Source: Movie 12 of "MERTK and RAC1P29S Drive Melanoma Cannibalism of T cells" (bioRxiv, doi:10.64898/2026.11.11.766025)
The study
The authors co-culture human melanoma cell lines with Jurkat T cells (a human leukaemia T cell line), living or heat-killed, and test whether the RAC1 P29S mutation and certain cell-surface receptors affect uptake of T cells by melanoma cells.

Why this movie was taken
It shows the automated segmentation used to score live co-cultures. The melanoma cells are IGR1-RAC1 WT, a line in which the original RAC1 P29S mutation was reverted to wild type; a companion movie shows the mutant line. Green: melanoma cells (CellTrace-CFSE). Magenta: living Jurkat T cells (CellTrace-Far Red). Outlines are drawn by software: white, melanoma cell mask and free T cells (these look greyer in the frames); yellow or orange, T cells scored as in contact, orange including partial overlap; cyan, T cells scored as engulfed. One panel, single confocal slice, 20x objective, acquired every 1.5 min; clock 0 to 748.5 min from the start of co-culture. Scale bar 20 µm.

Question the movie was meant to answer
How do the T cells and these melanoma cells interact over about 12.5 hours, and how many T cells are scored as free, in contact or engulfed over time?

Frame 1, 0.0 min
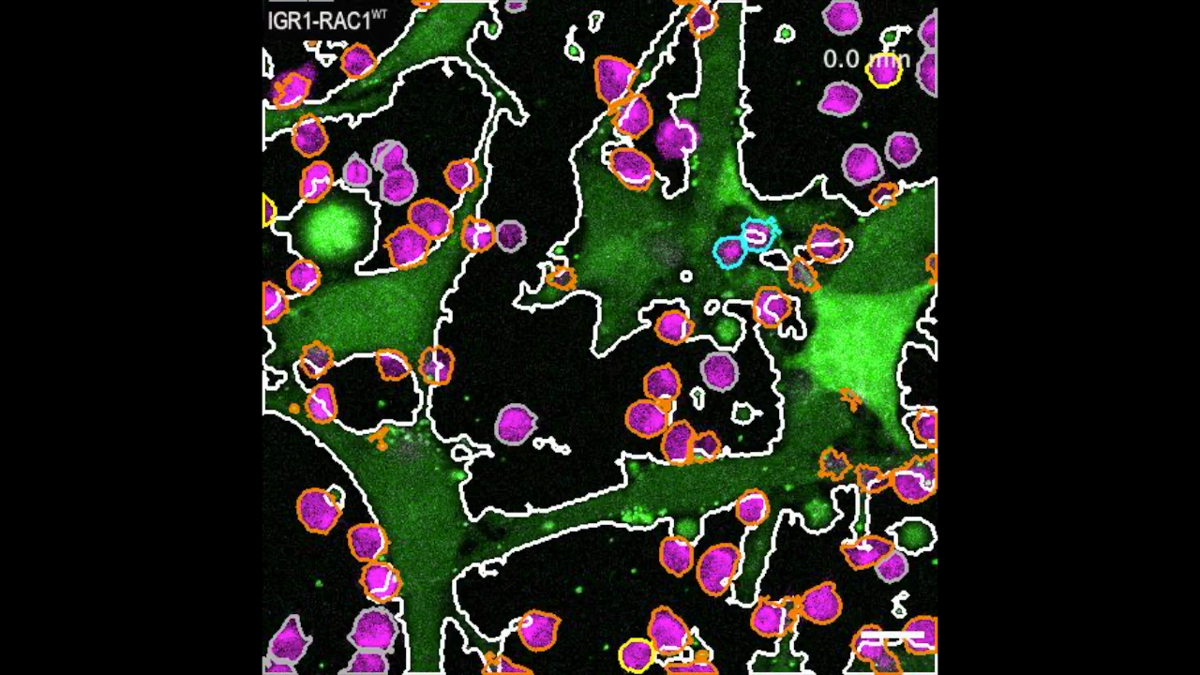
Two human cell lines share this dish. The IGR1 melanoma cells are adherent and spread, with long processes bridging neighbours, while the Jurkat T cells are round, only about a twentieth of the area of a spread melanoma cell, and lie in the gaps and along melanoma edges. Both dyes label cell protein generally, so they report identity and position, not signalling. RAC1, when GTP-bound, drives branched actin through WAVE and Arp2/3, the machinery behind lamellipodia and, in phagocytes, the cups that wrap prey. P29S speeds intrinsic nucleotide exchange, so RAC1 becomes active too readily (PMC12702776); here it has been reverted, so the movie asks how much these cells bind or take up living T cells without that push.

At the start, contact already dominates: most T cells are scored as touching melanoma margins, often only by slight overlap, and a minority are free. This probably reflects settling and loose adhesion, and touching does not show a synapse or killing. Two adjacent T cells within the central melanoma cell's outline are scored as engulfed. Such early uptake is possible, but a T cell lying over or under thin cytoplasm could look similar in one slice. One bright, rounded melanoma cell may be dividing or poorly attached.

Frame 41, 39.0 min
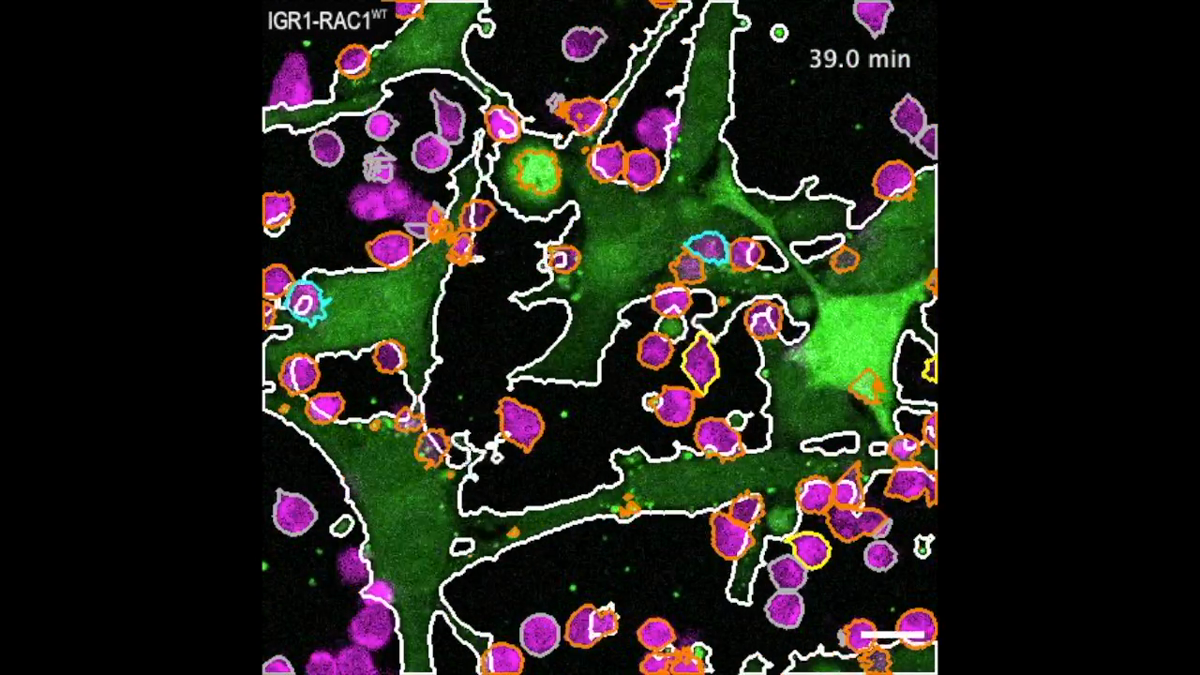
The bright, rounded melanoma cell turns out to be weakly anchored. It stays among its T cells until 27 min, fades from the slice by 31.5 min, and a matching cell sits beside the central melanoma cell at 39 min. A shift of roughly 65 µm that fast suggests drifting rather than crawling, and no division is seen. The spread melanoma cells hold their places, while the central one pushes a broad lamella into the open gap below it, probably by actin assembly that wild-type RAC1 can support.

T cells rearrange along these margins, and some become tapered or tailed, consistent with active motility. Uptake remains unproven: T cells in the central group switch between engulfed and contact scores, and one scored engulfed as the rounded cell faded appears to be back at the margin by 39 min. Reversible overlap explains this better than closed phagosomes. A T cell now scored inside the left melanoma cell needs to persist. Several clumped T cells carry no outline, so counts here are incomplete.

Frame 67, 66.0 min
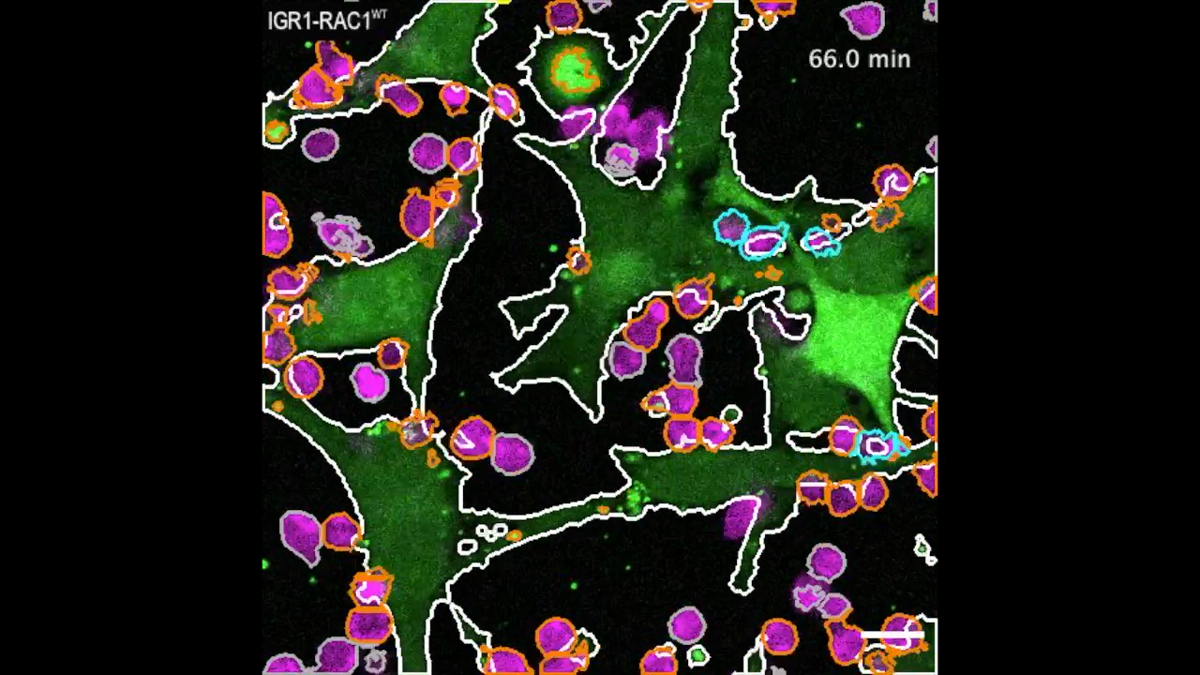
The melanoma cells mostly hold T cells at their margins and in the clefts between neighbours, and this interval weakens the case for uptake. The T cell inside the left melanoma cell failed the persistence test: it lost its engulfed score by 48 min. On the right, most T cells newly scored as engulfed occupy gaps that already existed between melanoma cells at 39 min. One stretches along such a cleft at 55.5 min, then rounds up and is rescored as contact by 66 min. Squeezing through narrow spaces explains this better than phagosome closure. Only one of the central pair seems to lie over continuous cytoplasm, where the slice cannot resolve depth.

In the upper left gap, a T-cell clump breaks up after 43.5 min, with some cells ending along the melanoma edges; their adhesions are probably loose and reversible. The rounded melanoma cell shifts about 25 µm between 61.5 and 66 min, consistent with weak anchorage, and its contact outline is a false T-cell call. The central cell's lamella narrows into points, with one extending further.

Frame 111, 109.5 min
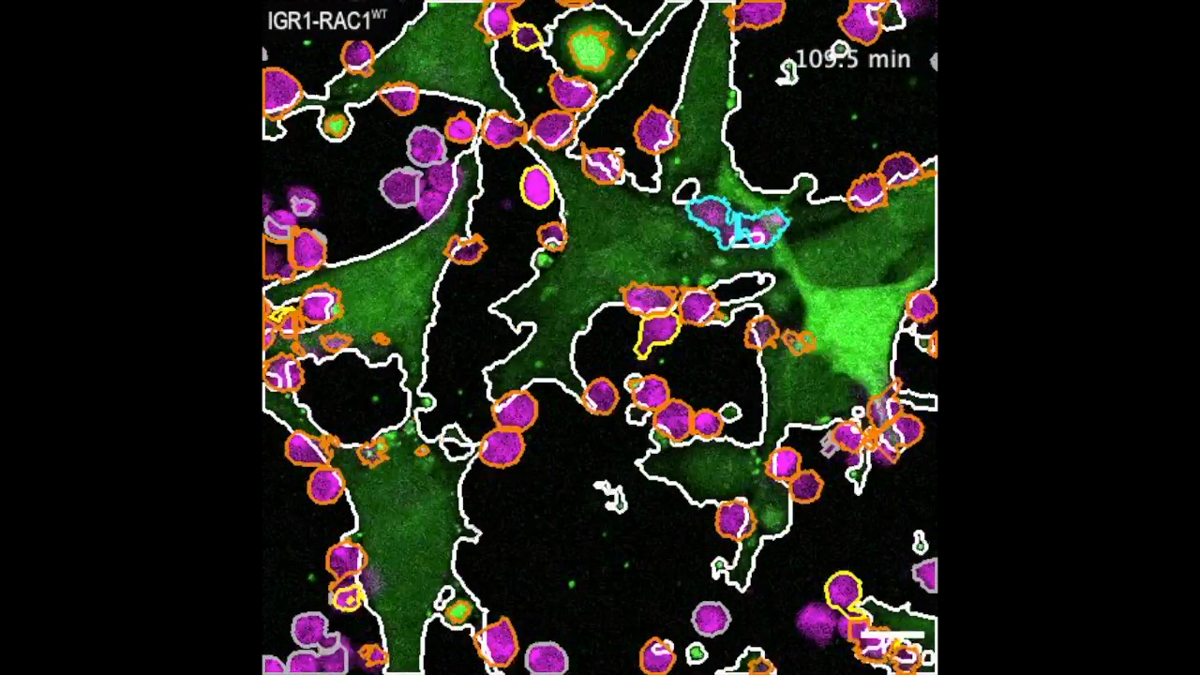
The lower melanoma cell gives up much of its spread this interval, and its withdrawal tests the engulfed calls beside it. The long bridge to the left-hand neighbour thins, breaks up in the mask between 79.5 and 96 min, and leaves only a scrap by 109.5 min. The cell's opposite end also pulls back, leaving a compact body, probably through lost adhesions and myosin contraction. It keeps its dye, so nothing here shows lysis by T cells.

Two T cells scored as engulfed in the cleft above it at 72 and 79.5 min lose that score by 96 min as the cleft opens, and T cells now sit there at exposed edges. This supports trapping between neighbours over uptake. Another T cell, in a notch of the left melanoma cell, is scored engulfed at 79.5 and 87 min, then contact again. The central T cells stay near the junction, but their scores keep switching and depth remains unresolved.

The rounded melanoma cell is missing at 96 and 103.5 min and back by 109.5 min, again fitting weak anchorage.

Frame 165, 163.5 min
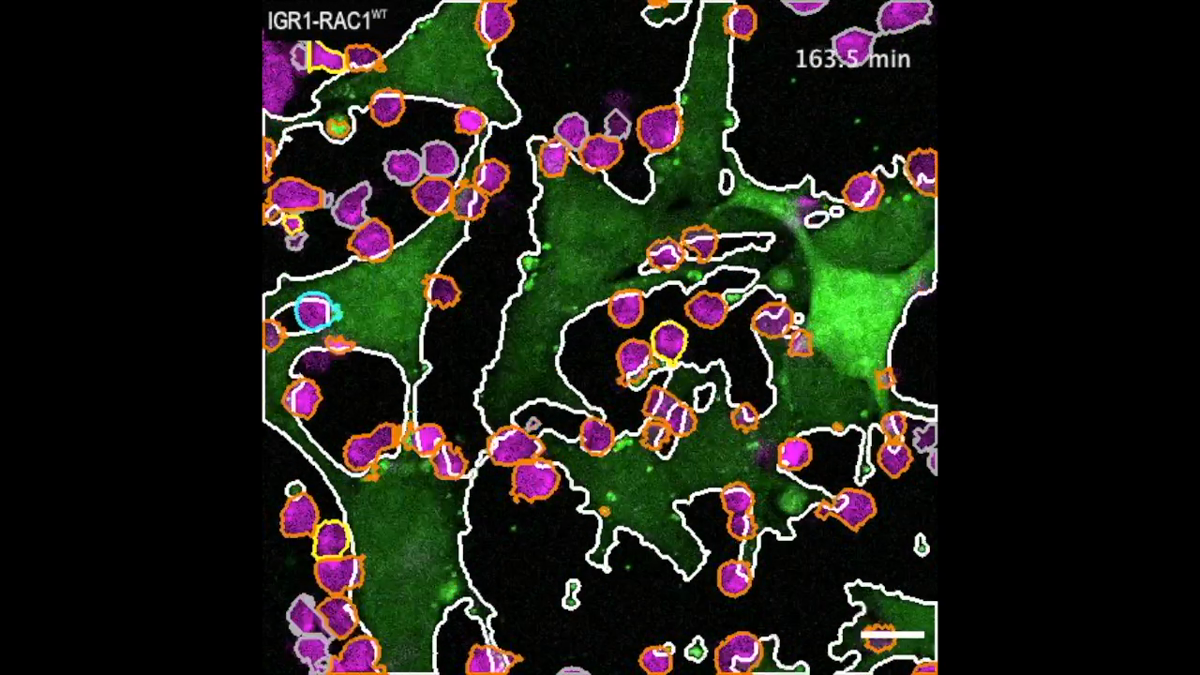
The lower melanoma cell regains its spread area, confirming that the earlier retraction was not death. It stays compact to about 133 min. A separate patch of cytoplasm then appears to its left at 135 min and within roughly ten minutes becomes a lobe about 25 µm across, as dense in dye as the compact body and joined to it by a narrow waist. That is fast and thick for a thin lamella, so part of the cell settling back into the slice, or a neighbouring or sister cell landing there, is as likely as lamellar advance. By 163.5 min the broad body sends out pointed processes and meets the central cell's lower end, where RAC1- and Arp2/3-driven protrusion with new adhesions is the likely engine. Meanwhile the central cell loses its link to the upper-left neighbour between 145.5 and 156 min.

The central T cells now argue further against stable uptake. Their scores flicker, one is no longer distinct at the junction by 156 min, and two others end up as contacts along a narrow slit.

One T cell remains in the left cell's notch throughout, scored engulfed at 127.5 min, contact at 135 and 145.5 min, then engulfed again. Its notch still opens to the side, so a firmly held, partly wrapped T cell fits better than a sealed phagosome.

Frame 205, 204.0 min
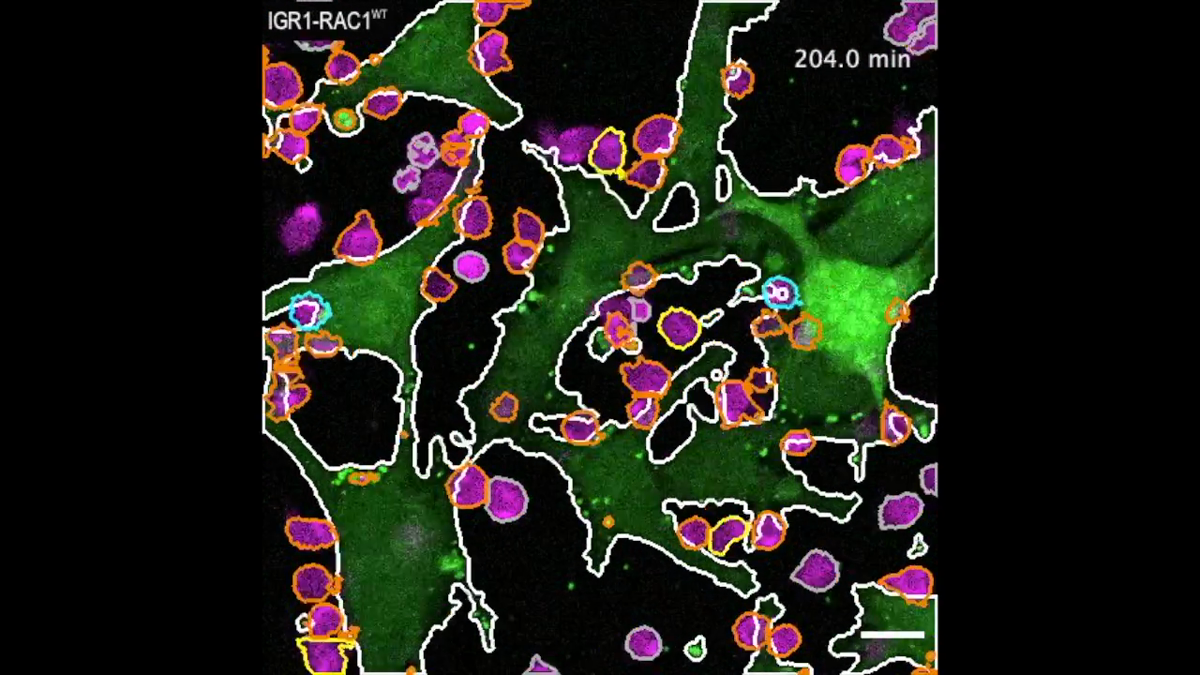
The melanoma cells hold T cells mostly at their edges, and T cells remain mobile enough to leave. One T cell travels alone up the open corridor between the left and central melanoma cells, covering about 48 µm from 171 to 204 min while both neighbours hold place. At roughly 1.5 µm/min this fits crawling, although passive drift is possible.

Most new engulfed calls are again brief. One at the central cell's upper corner becomes contact by 175.5 min, and one in the right-hand junction disappears by 192 min. The notch T cell stays put, scored engulfed from 192 min onward, but its side opening persists.

A dim T cell reaches the central cell's left margin by 183 min and lies inside its outline from 192 to 204 min, still scored contact. It may be over or under thin cytoplasm, so the scoring can miss candidates as well as overcall them.

The lower cell lengthens its rightward processes, forming a recess that shelters three T cells, all scored contact.

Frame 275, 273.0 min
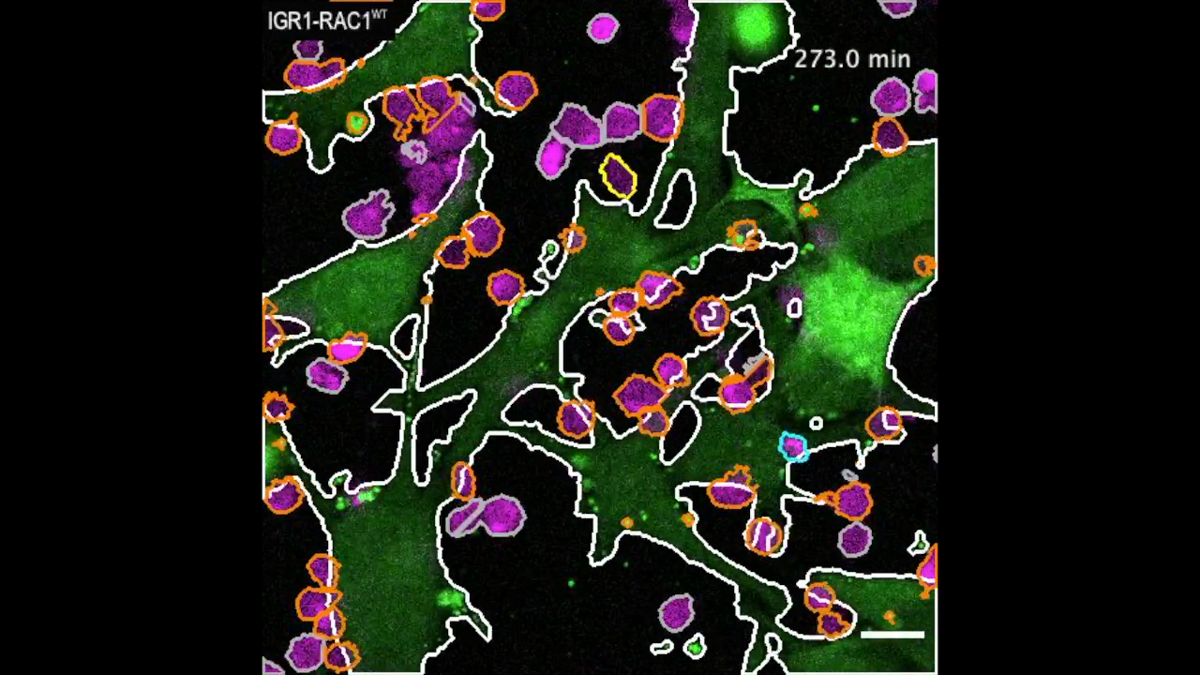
The melanoma cells reshape their arms, and the best engulfment candidate fails. The T cell in the left cell's notch loses its engulfed score by about 213 min, stays in place as a shrinking contact to about 248 min, and is gone by 252 min, so that hold was temporary; sliding out of the slice and slow breakdown could both shrink it. No T cell is scored engulfed at 228 or 240 min; three are at 261 min, but only one at 273 min. That survivor, beside the gap next to the lower cell, stays nearly fixed from 204 min and is first scored engulfed at about 248 min, flickering back to contact at 255 min. It is the candidate to follow, though its position at an edge still allows simple overlap.

The central cell withdraws its upper-left arm, mainly between 228 and 252 min, leaving neighbouring T cells in a row scored free; they probably adhere to one another. Its lower-left process meanwhile reaches the left-hand bridge by 240 min, closing the corridor, probably through actin-driven protrusion.

The dim T cell inside the central outline fades, fitting movement out of the slice; digestion is not shown. A bright, rounded melanoma cell appears at the top by 252 min, possibly the weakly anchored one.

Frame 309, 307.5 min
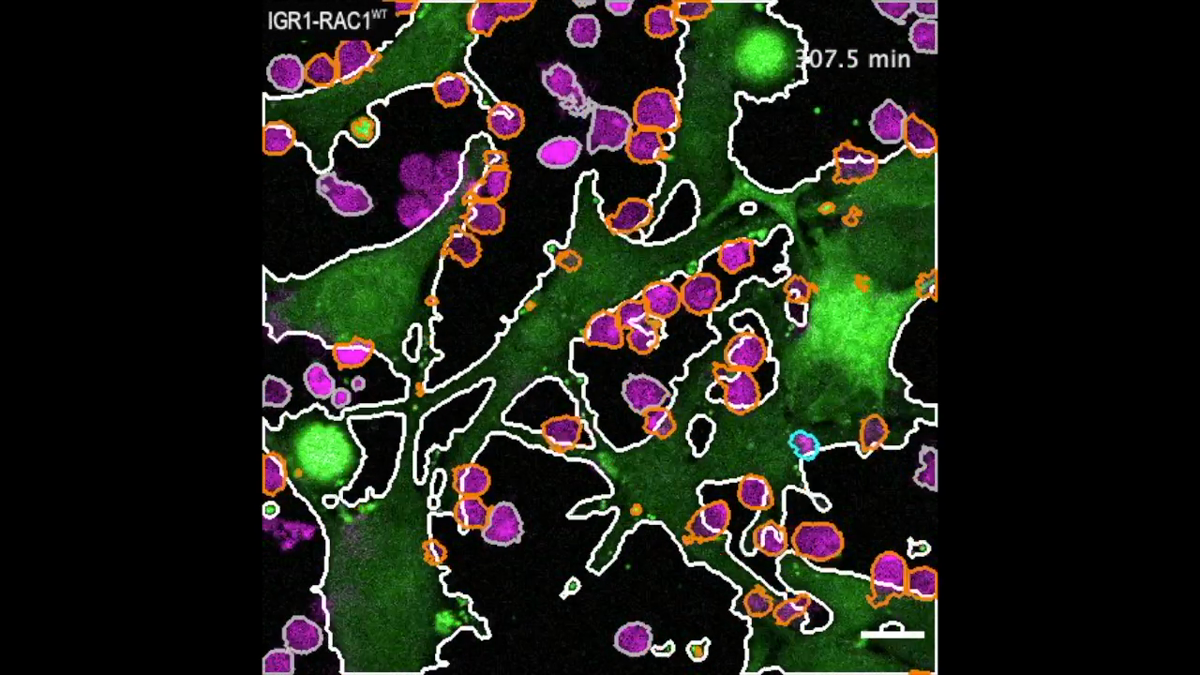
The melanoma cells keep exchanging T cells at their edges, with little sign of stable uptake. The candidate beside the lower cell's gap stays near its site but is scored contact at 279 min, then engulfed from 283.5 to 307.5 min. It still sits at the edge, so firm attachment or overlap remains possible. A second engulfed call between the lower cell's processes, on a T cell already scored that way at 261 min, lasts from 279 to 283.5 min and is contact by 291 min.

One bright T cell reaches the central cell's upper tip, is scored in contact from about 276 to 295.5 min, and is free again by 301.5 min. T cells also line up beneath the central arm, all scored contact, probably through weak adhesion.

Near the left cell, a bright T cell has two small bodies beside it by 307.5 min, possibly apoptotic fragments, though the cause is unknown.

A rounded melanoma cell appears at left by 279 min while the top one remains; with two present, the top cell's identity with the earlier drifter is uncertain. Contact outlines within the left rounded cell are false T-cell calls.

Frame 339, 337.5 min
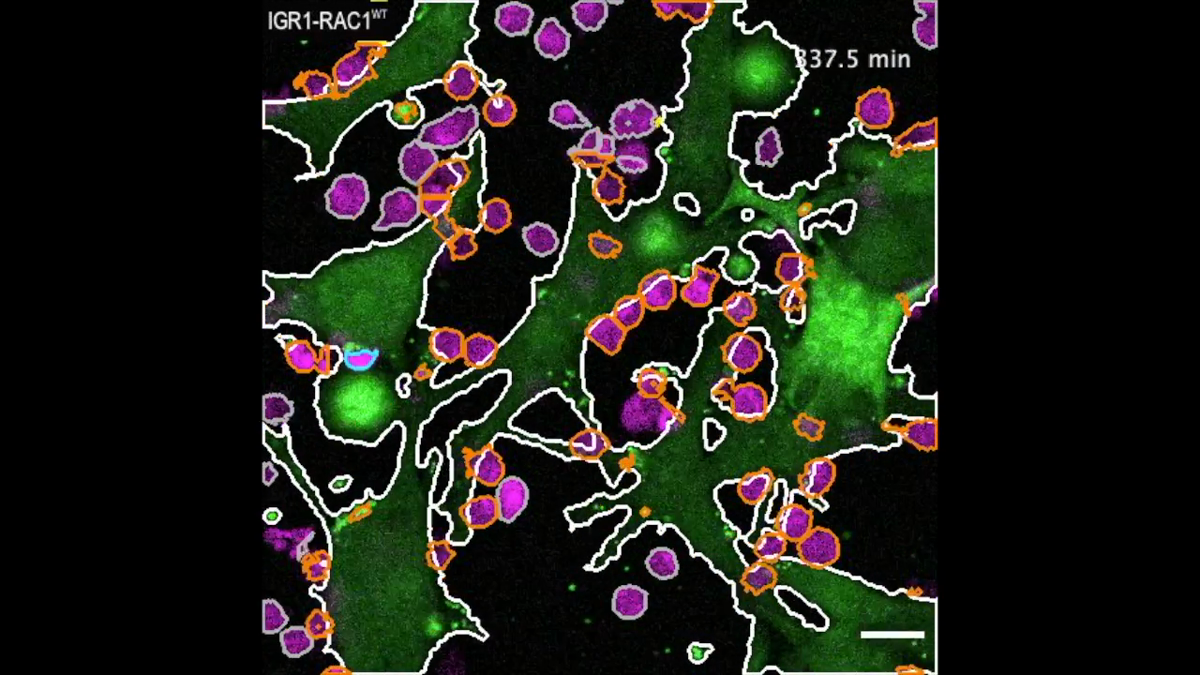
The candidate engulfed T cell now shows how poorly score and position agree. It loses its engulfed score by 312 min and remains contact through 337.5 min. By then it is dimmer and apparently surrounded by continuous melanoma signal, as the gap edge now lies beyond it. The melanoma margin may have advanced around, over or under it, and one slice cannot tell these from true uptake.

The only engulfed call at 337.5 min has a geometric cause: the left rounded melanoma cell moves about 20 µm toward the left cell and sandwiches the bright T cell held at its margin. Contact outlines within the rounded cell at 318–331.5 min are false calls. A further rounded melanoma body comes into focus over the central cell by 336 min, while the top one is still present; it probably lies on top of the spread cell.

T cells remain mobile. The clump at the left cell's tip loosens around that arm, and two T cells reach the corridor's lower end by 324–327 min, then stay there, probably adhering in the corner. Clustered T cells still escape outlining. The two small bodies beside the other bright T cell are no longer distinct; their fate is unknown.

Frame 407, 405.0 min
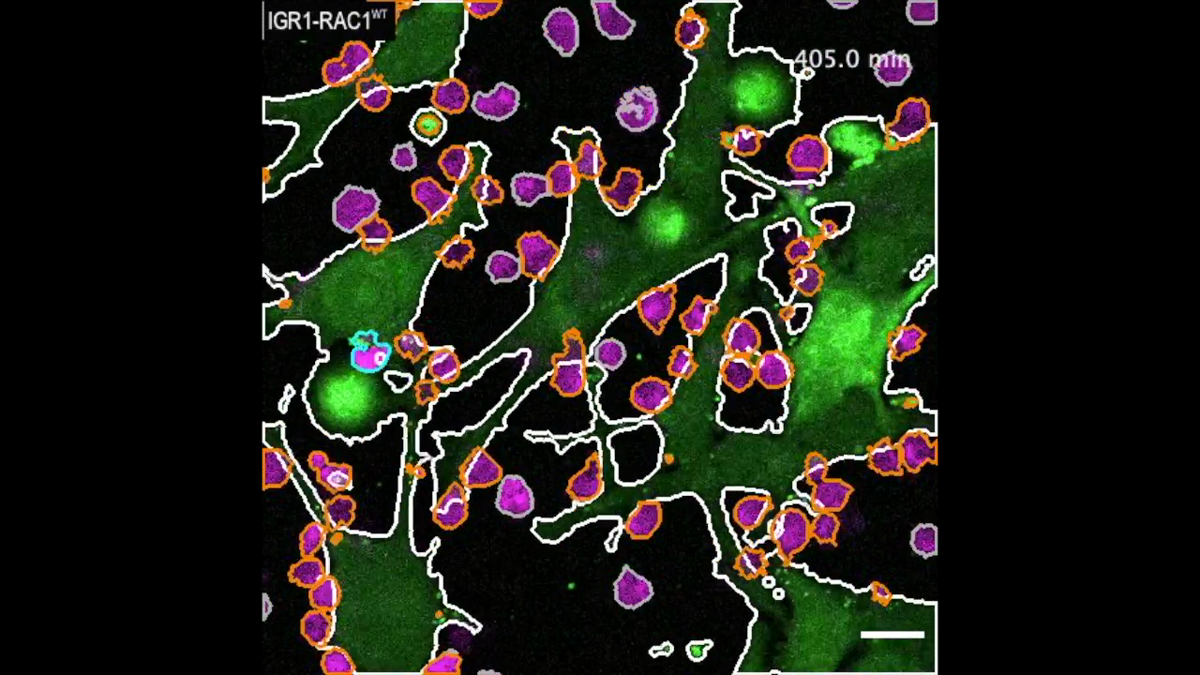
The T cell caught between the left cell and the left rounded melanoma cell has become the most persistent uptake candidate. It stays at that junction and is scored engulfed for nearly the whole interval, lapsing to contact only for moments at about 354, 360 and 368 min. It keeps its dye, so digestion is not shown, and with melanoma cells pressing on both sides, sandwiching still explains it as well as a sealed phagosome. A neighbouring engulfed call at 396 min is contact by 405 min.

The dim T cell inside the central cell's upper body barely moves, flickering between contact and no score to about 390 min, then is unscored haze. Leaving the slice fits, though slow breakdown cannot be excluded. A rounded melanoma cell lies close by over the central cell throughout.

The lower cell replaces its short left-pointing fingers with one longer, thicker arm, probably through actin-driven extension, while the gap between the central cell and its right-hand neighbour widens and holds several T cells. The row of T cells beneath the central cell's upper arm disperses, again showing reversible adhesion. An irregular, bright melanoma body is evident at upper right by 405 min, possibly a detached or dying cell.

